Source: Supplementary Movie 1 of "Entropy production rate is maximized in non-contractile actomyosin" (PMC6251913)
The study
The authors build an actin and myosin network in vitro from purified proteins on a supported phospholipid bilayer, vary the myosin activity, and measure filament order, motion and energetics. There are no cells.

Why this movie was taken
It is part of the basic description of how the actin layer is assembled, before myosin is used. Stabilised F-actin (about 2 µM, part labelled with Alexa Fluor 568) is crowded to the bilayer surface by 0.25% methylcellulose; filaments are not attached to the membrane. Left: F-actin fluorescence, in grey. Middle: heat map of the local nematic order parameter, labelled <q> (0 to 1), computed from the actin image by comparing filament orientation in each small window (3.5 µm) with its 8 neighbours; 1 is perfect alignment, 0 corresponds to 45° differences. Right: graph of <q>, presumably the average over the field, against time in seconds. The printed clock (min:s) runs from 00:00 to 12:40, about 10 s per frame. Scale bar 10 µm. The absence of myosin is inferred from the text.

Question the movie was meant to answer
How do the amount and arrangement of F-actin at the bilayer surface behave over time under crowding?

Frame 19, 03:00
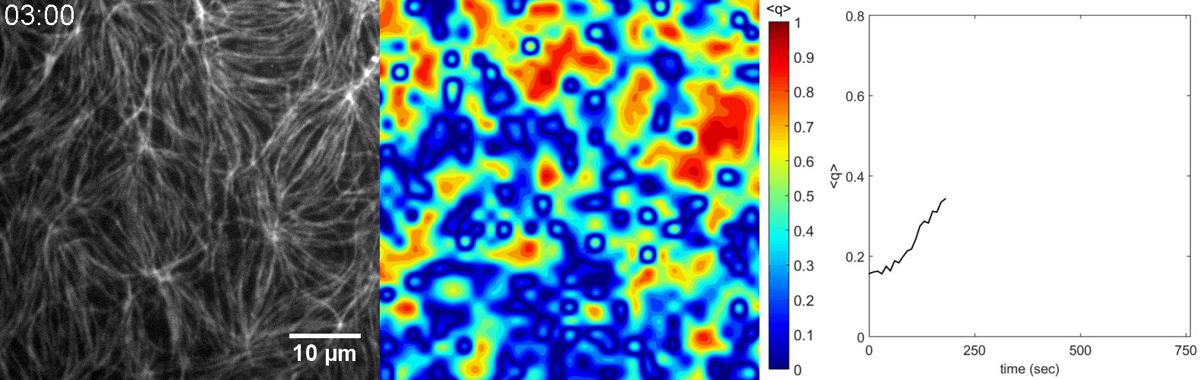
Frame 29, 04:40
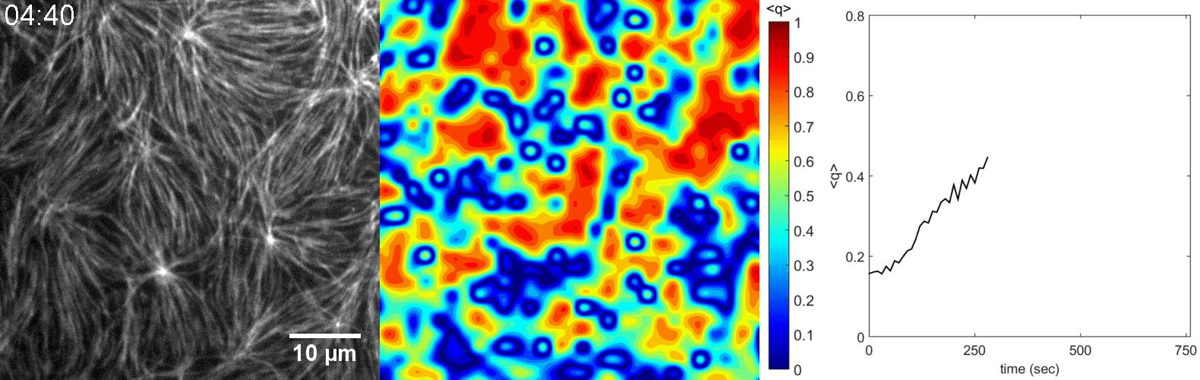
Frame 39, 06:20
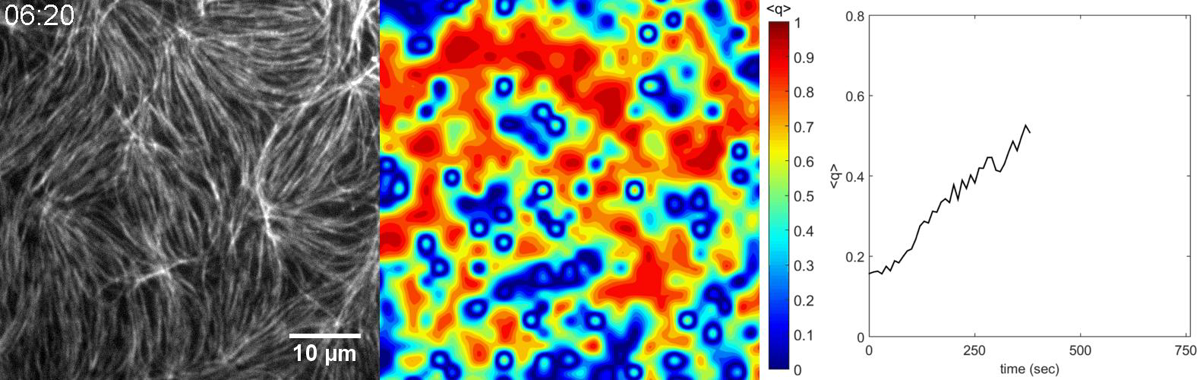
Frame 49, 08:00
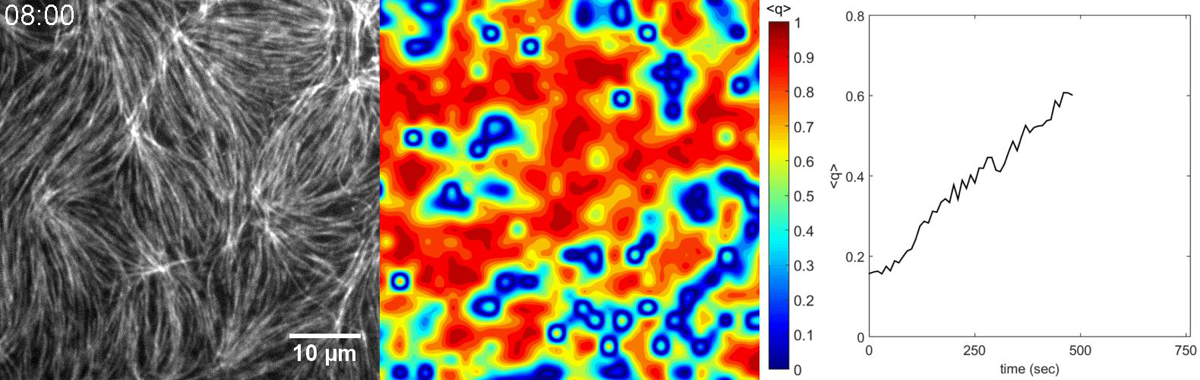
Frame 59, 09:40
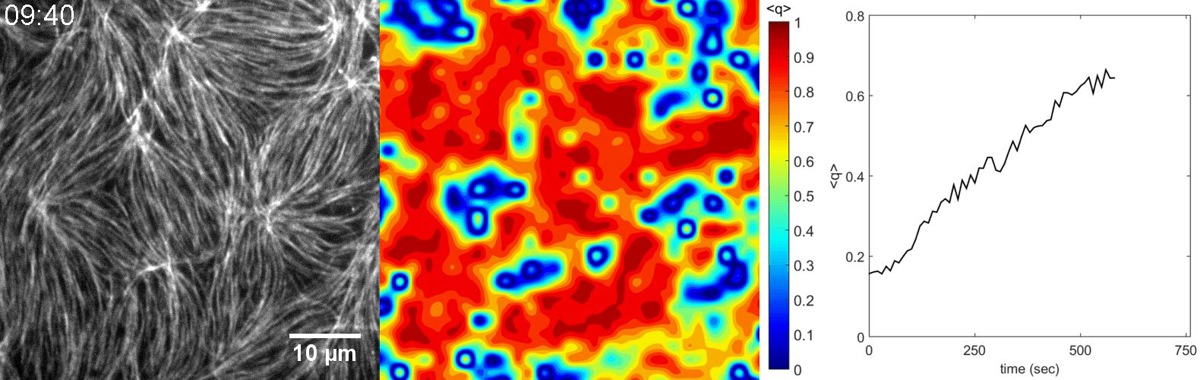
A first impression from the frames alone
Two foci joined by a strand move toward each other while the lower focus stays put: slow contraction without motors?. The notes treat the foci as holding their places. Followed by eye from 02:10 to 12:40, the upper-central core moves roughly 4-5 µm toward the upper part of the field. The focus above it moves several µm sideways, mostly before about 05:00. Their separation falls from roughly 17-18 µm to about 13 µm, while the distance from the upper-central core to the lower focus grows. The lower focus and the actin-poor gap beside the core barely move, so stage drift does not explain this. The right-hand focus also shifts a few µm. In other systems, depletion forces and passive crosslinkers slide overlapping filaments to increase their overlap, so a depletion-bundled strand could pull its two ends together. This would be a motor-free contractile background to subtract before attributing contraction to myosin. Relaxing nematic elasticity, growing pressure from arriving filaments, or trace myosin could also move the cores.

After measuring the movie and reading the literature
Actin foci drift while the layer forms
While a layer of actin filaments settles onto a membrane in one movie, apparently without motors, its six tracked star-like foci each shift by about 2 to 7 micrometres, and the one pair joined by a clear strand ends about 2 micrometres closer together, but whether the strand pulled them cannot be told.

Two tests that would settle this are absent. Material flow along the strand could not be resolved: an injected shift of 0.5 px per frame was invisible, and the pull would need about 0.2. No second assembly movie was available among those opened. Contraction by the strand is therefore neither shown nor excluded.

What is seen: stabilised filaments settle on a bilayer under methylcellulose and form star-like foci. Against a speck that stays within a pixel, 6 of 6 tracked foci move, by 1.7 to 6.5 µm, in different directions. The upper-central focus rises 3.6 µm; the top one shifts 6.5 µm, in part because its core breaks up and re-forms. Their separation goes from 16-17 to 14.6 µm, less than the first reader's 17-18 to 13, with a dip and a rebound.

The pair is the only one of 15 with a clear strand (brightness ratio 1.37; next 1.15). Two facts weaken the idea that the strand draws them together. The approach starts at about frame 28, before a continuous strand exists at frames 40-48, and it slows from 0.59 to 0.10 µm/min as the strand strengthens. And the six foci as a group show no detectable net contraction from frame 28 (areal strain +0.01, leave-one-out -0.03 to +0.08).

Other measurements go the other way. Depending on the strand threshold, 29% to 54% of the approach follows its appearance. Three pairs shorten more in the late window, but all share one moving focus; leaving that focus out, the stranded pair is first of 10. Automatic core sets in this movie gave negative mean pair changes, linked and unlinked alike.

In the assembled networks of Movies 2 and 3, before contraction, foci hardly move (median 0.14 µm; 55 and 85 cores), and pairs with brighter lines do not shorten more; an imposed 8% shrinkage was recovered. These networks are already settled, so they do not test assembly.

The likeliest account, by inference, is individual rearrangement of foci as filaments arrive and align (65%), with a depletion pull of about 1 µm possible (20%).

The paper states that defect motion is not observed, true of the assembled networks but apparently not of this assembly phase; its supplementary assembly montage could not be opened. Motor-free zipping and strands between poles and crowded asters that change before settling are known, and methylcellulose alone did not slide filaments in the anillin study. What remains new is small: focus displacements in one movie.

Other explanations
(1) Depletion-driven pull along the strand, about 20% as a contributor. For: n = 1 of 1 clearly stranded pair shortens by 0.8-1.5 µm after onset. Against: approach starts earlier and decelerates; linked pairs do not shorten in Movies 2 and 3, though those networks are already settled. Flow along the strand cannot decide: half-strand shifts were -0.37±0.53 and +0.50±0.71 px/frame, while the pull would need about 0.2 px/frame in total, and an injected 0.5 px/frame per half was not distinguishable from zero. Short bundle pieces near C before frame 40 leave an earlier pull open.
(2) Pressure or advection by arriving filaments, about 12%: mean brightness doubles (42 to about 95-100, display units); not separable from relaxation here.
(3) Trace myosin, about 3%: no detectable net strain of the six foci from frame 28; finished thermal network reported without divergence. Absence of myosin in Movie 1 is inferred from the text.
(4) Stage drift: excluded. (5) Core shape change and handover: explains part of T's early step, not C's steady rise.

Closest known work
Nearest: PMC4364982 (opened, passages): motor-free actin bundle networks made by Mg2+, PEG or filamin; filament zipping (about 0.15 pN), stored tension, and PEG-made poles joined by aligned filaments that later transform into a network. Same: depletion, foci joined by strands, rearrangement without motors. Differs: confinement, PEG, no bilayer.
PMC9481034 (opened, passages): methylcellulose actin asters that "could still change considerably until settling in their final state", then stay. Differs in geometry and scale.
PMC8319318 (opened, passages): anillin contracts bundles without motors; in 0.1% methylcellulose without anillin, filaments neither bundled nor slid, and depletion is said not to contribute. Counts against a depletion pull, at lower crowding.
PMC9894751 (opened, passages): actin nematic in 0.25% methylcellulose with half-integer defects.
PMC2443286 (abstract only): methylcellulose bundling.
Left as new: only the measured focus displacements during assembly on a bilayer, one movie.

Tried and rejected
First tracker lost W and was ambiguous for T; replaced by end-anchored path tracking. First speck centroid wandered by about 4 px; a sharper filter fixed it. Flow by profile shift on the strand: positive control added, no power below about 2 px/frame per half. Kymographs showed no readable sliding. Automatic cores in Movie 1 (12-19 cores, 12-30 pairs) were too few and noisy; no linked/unlinked difference. Repeated frames ruled out in Movies 2 and 3. Withdrawn from my first version: that most of the approach precedes the strand (threshold-dependent, 46-71%) and that C-T is unremarkable among independent pairs (the larger late falls share R). Laser cutting, methylcellulose series and myosin-free actin cannot be tested on a movie.

